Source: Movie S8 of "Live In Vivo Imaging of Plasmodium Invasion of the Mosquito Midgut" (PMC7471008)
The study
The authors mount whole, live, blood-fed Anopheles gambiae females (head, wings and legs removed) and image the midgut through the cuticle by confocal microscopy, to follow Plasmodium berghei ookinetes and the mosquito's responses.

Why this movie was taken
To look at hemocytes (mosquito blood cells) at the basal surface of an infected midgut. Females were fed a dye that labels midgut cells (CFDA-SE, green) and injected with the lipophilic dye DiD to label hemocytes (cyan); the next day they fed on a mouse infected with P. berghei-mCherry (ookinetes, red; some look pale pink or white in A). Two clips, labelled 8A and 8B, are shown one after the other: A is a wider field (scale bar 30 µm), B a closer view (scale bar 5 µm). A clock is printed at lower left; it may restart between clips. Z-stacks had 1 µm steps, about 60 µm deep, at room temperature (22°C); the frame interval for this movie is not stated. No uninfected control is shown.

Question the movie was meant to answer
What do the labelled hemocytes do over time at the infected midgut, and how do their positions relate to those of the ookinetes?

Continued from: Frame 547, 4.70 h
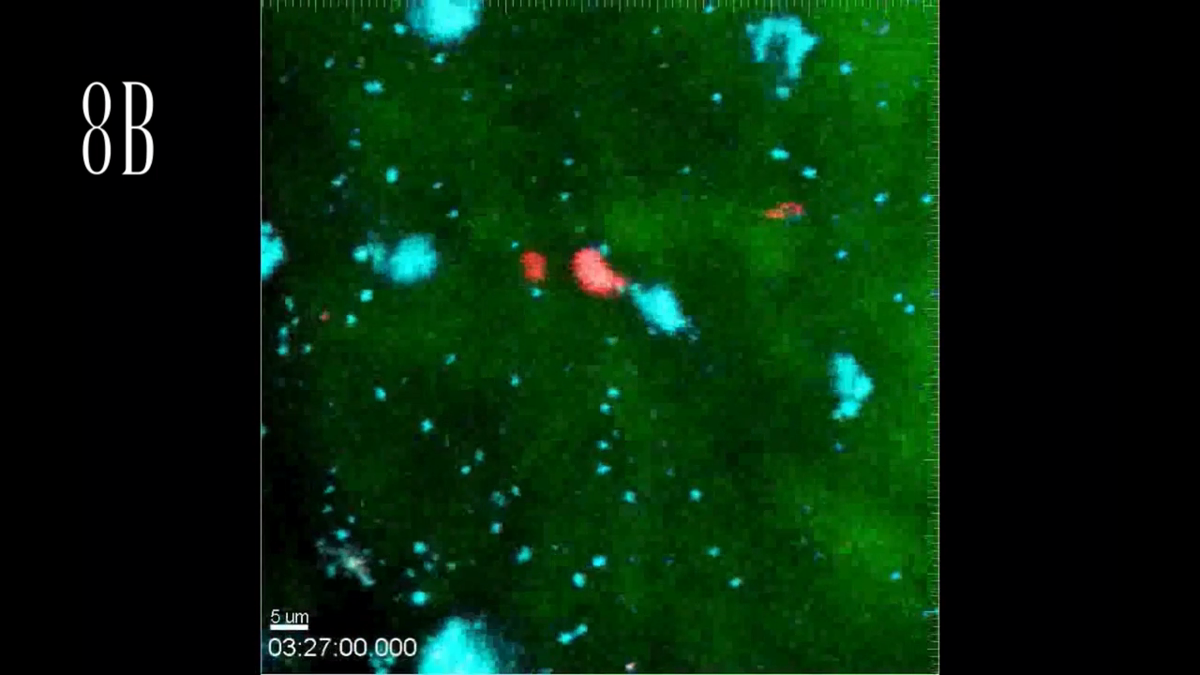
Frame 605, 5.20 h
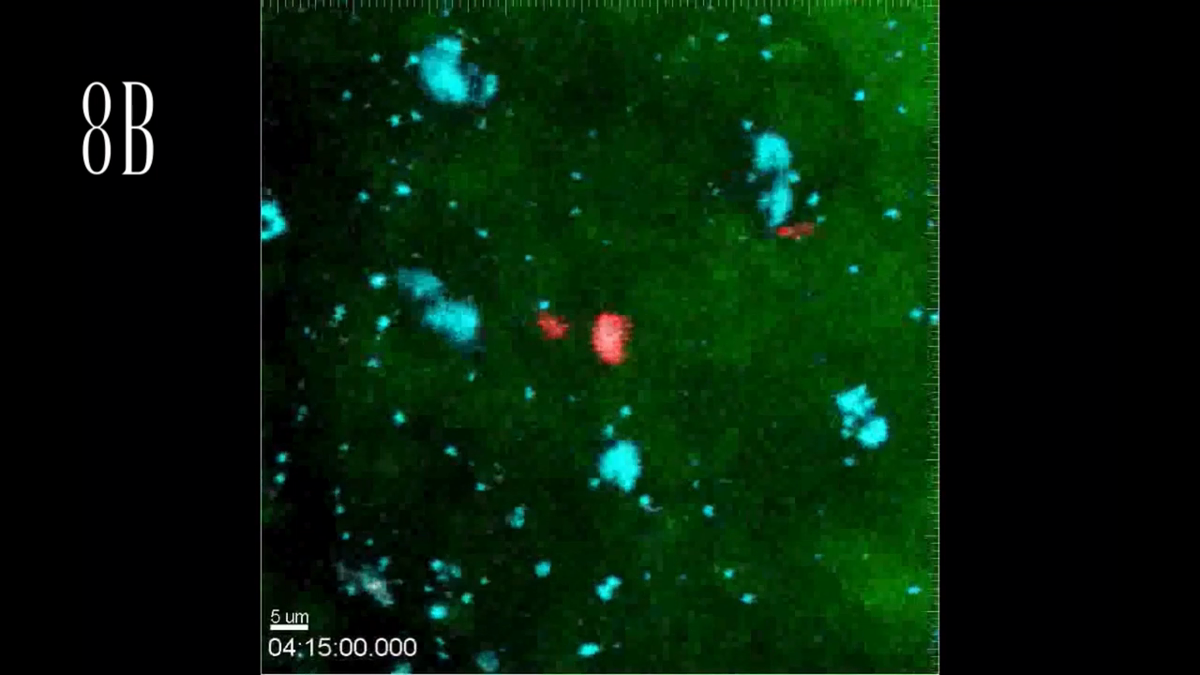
The close association at the central ookinete breaks up, so what I read as following was probably a long but temporary encounter. Over 48 clock minutes the hemocyte pinches into two unequal lobes, rejoins, broadens and rounds up while travelling about 20 µm. It ends some 10 µm from the parasite, with DiD dots between them that could be shed vesicles. The ookinete straightens from comma to oval and stays bright, so no killing is evident.

The central ookinete has also stopped gliding past its neighbour. Both larger ookinetes shift about 8–9 µm with their spacing kept near 8 µm and share even minute-to-minute jitter, and the lobed hemocyte beside them moves similarly, while specks drift only 2–3 µm. A common tissue layer therefore carries them now. The hemocyte leaving the central parasite does not share that jitter, as expected if it is no longer attached.

Another hemocyte stretches and moves roughly 17 µm until it nearly abuts the thin ookinete, which merely follows the specks, so here the hemocyte closes the gap. However, most hemocytes shift in the same general direction by different amounts, so layered tissue motion or hemolymph flow could contribute, and chemotaxis is not established.

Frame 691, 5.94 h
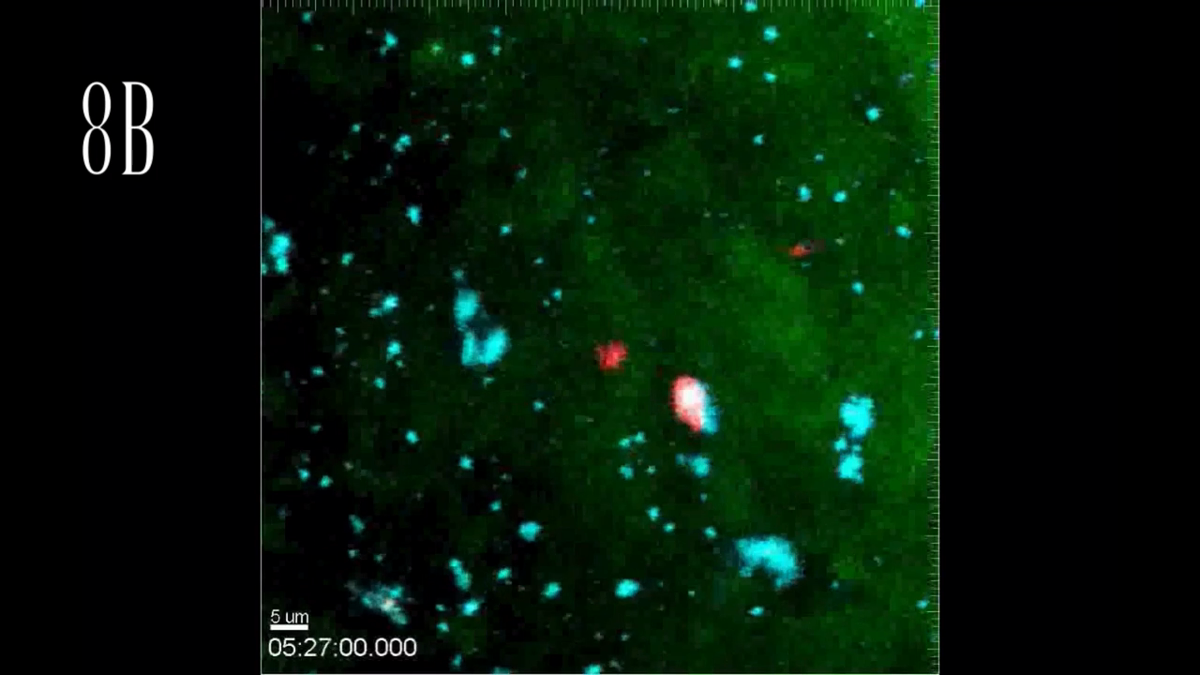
A hemocyte now makes the closest engagement of this clip with the central ookinete, arriving largely by its own movement. It first slides across the thin ookinete without stopping, rounds into a C, then turns toward the central parasite. It covers about 20 µm in some 36 clock minutes against the sideways drift of its neighbours, so active crawling fits better than shared tissue motion. The wide view shows that this cell had passed over the curved ookinete earlier, making the central parasite a later stop on the same path. By 5:02 its tip touches the ookinete, and by 5:27 only a rim shows along the flank while mCherry and DiD overlap in a white core. The hemocyte may be spreading over or under the parasite, but projection cannot prove wrapping, and part may have left the imaged depth. A small DiD piece left behind could be shed material.

The ookinete shifts about 13 µm, the rounder one 9 µm and specks about 3 µm. The two parasites jitter together and their spacing grows only from 8 to nearly 12 µm over more than an hour, so most of this shift is shared tissue motion. The ookinete stays bright, so killing is not evident. The hemocyte that accompanied it earlier moves farther off, so partners change. One targeted-looking approach does not establish chemotaxis.

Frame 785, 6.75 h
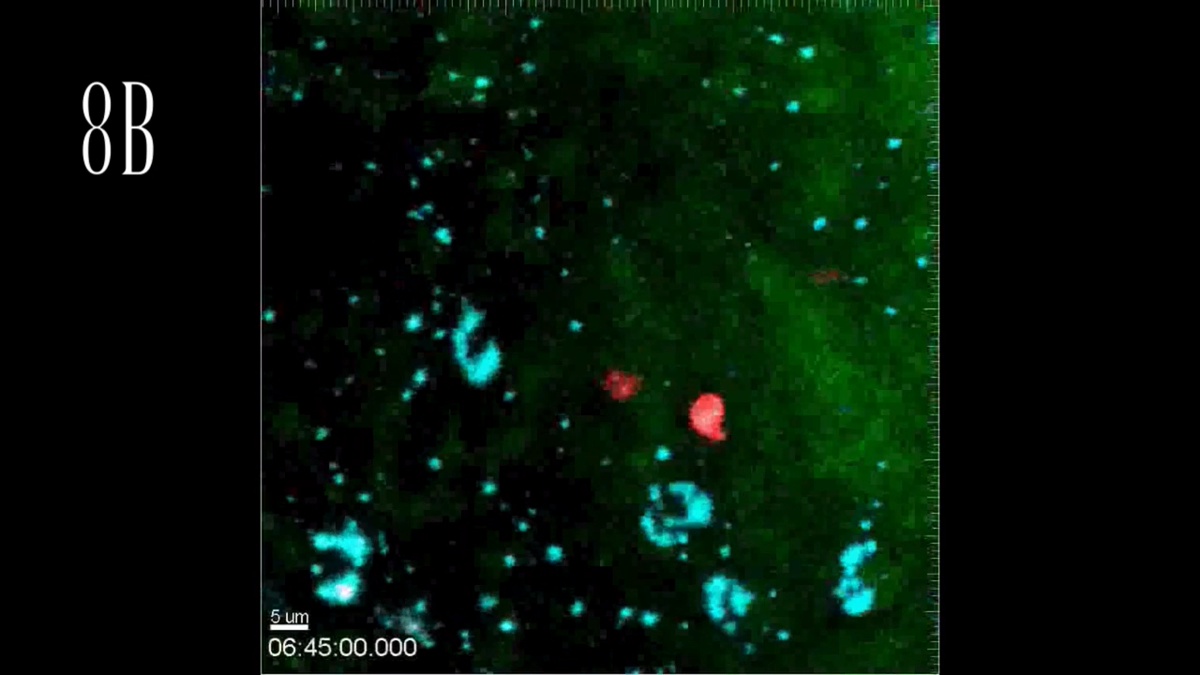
The hemocyte lets go of the central ookinete after circling and crossing it, so last time's close engagement was temporary. By 5:40 it has shifted to the side facing the thin ookinete, and by 5:52 it lies between the two larger ookinetes, with DiD dots reaching the rounder one. At 6:05 it shows on opposite sides of the central parasite, then emerges on the far side, opens into a ring about 9 µm wide and leaves a gap of about 6 µm. The white overlap disappears and the ookinete stays bright, so neither lasting DiD uptake nor killing is evident; invisible microvesicle signalling remains possible.

Elsewhere, one hemocyte travels about 42 µm fairly steadily while reshaping, and others roughly 19, 7 and 2 µm in broadly the same direction. Such uneven travel fits individual crawling, though flow may help. None heads for a parasite.

The two larger ookinetes keep a spacing of about 12 µm throughout, and late on they shift sideways and back together with a nearly stationary hemocyte, unlike the specks. They are therefore riding a shared tissue layer, and the central parasite shows no gliding of its own here.

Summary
*Plasmodium* ookinetes cross the midgut epithelium and stop beneath the basal lamina, facing the hemolymph where hemocytes circulate or crawl. Both clips show the same infected gut at the same time. Clip B is a close-up of part of clip A, and its clock zero falls at about 1:40 on clip A's clock. Clip A's clock therefore reads in hours and minutes and runs to 8:25, with an image every five minutes.

Many DiD-labelled hemocytes are scattered across the gut, reshaping and moving mostly well under 1 µm/min. They meet ookinetes one at a time and leave. The brightest ookinete in A, the central one in B, starts without a hemocyte body nearby. DiD-labelled material reaches it around 1 h on B's clock, and a hemocyte stays with it from about 2:12 until they part before 5:12. A second hemocyte, which had earlier passed over the curved ookinete, touches it at 5:02, overlaps it by 5:27, circles, and is about 6 µm away by 6:45.

The parasites move in bursts. Around 2:12 the central ookinete glides some 16 µm in three minutes and the curved one leaves in another direction; otherwise tissue mostly carries the central and rounder ookinetes together.

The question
The movie answers partly. Hemocytes move individually, change shape, and make repeated, temporary contacts or near-contacts with ookinetes: a lone ookinete (2.70 h), a hemocyte alongside it (1.15 h in the wide view; 3.79 and 4.36 h close up), close overlap (5.94 h) and departure (2.50 and 6.75 h, the same moment in the two views).

No complete engulfment or lysis is evident. Hemocyte number in the wide field stays roughly constant, and after the start the nearest hemocyte is about as far from the ookinetes as chance placement would give, though only a few parasites can be compared. The extra hemocytes late in B's field are therefore local redistribution. Without an uninfected control, recruitment and chemotaxis remain untested. Projection cannot prove contact, and microvesicle release or complement attack would be invisible here.

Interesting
1. One ookinete meets successive hemocytes, and one hemocyte visits successive ookinetes, while the parasite stays mCherry-positive for hours. Hemocytes may probe or deposit signals rather than engulf, or the basal lamina may shield the parasite. I am fairly confident of the serial visits, but not of their function. Laminin and TEP1 labelling with depth-resolved tracking, compared with uninfected guts, would test this.

2. Between 2:12 and 2:15 in clip B a hemocyte jumps nearly 20 µm alongside the gliding ookinete, much faster than hemocytes otherwise crawl. It may have been stuck to the parasite and dragged, which would require direct contact, or both may have been thrown by a local contraction. My confidence in the joint move is high and in its cause low. Faster stacks with a fixed tissue marker and a basal lamina label would separate these.

3. White patches appear inside DiD-labelled bodies without an obvious ookinete (the large mass at 2.70 h, a hemocyte at 6.75 h). Signal in the mCherry channel could mean ingested parasite material, but autofluorescence or bleed-through is equally plausible. My confidence is low. Spectral imaging, unlabelled parasites and staining of isolated hemocytes for parasite proteins would test this. The steady fall of CFDA and the fading of the ookinete's white core are more simply bleaching, dye loss or a depth change.

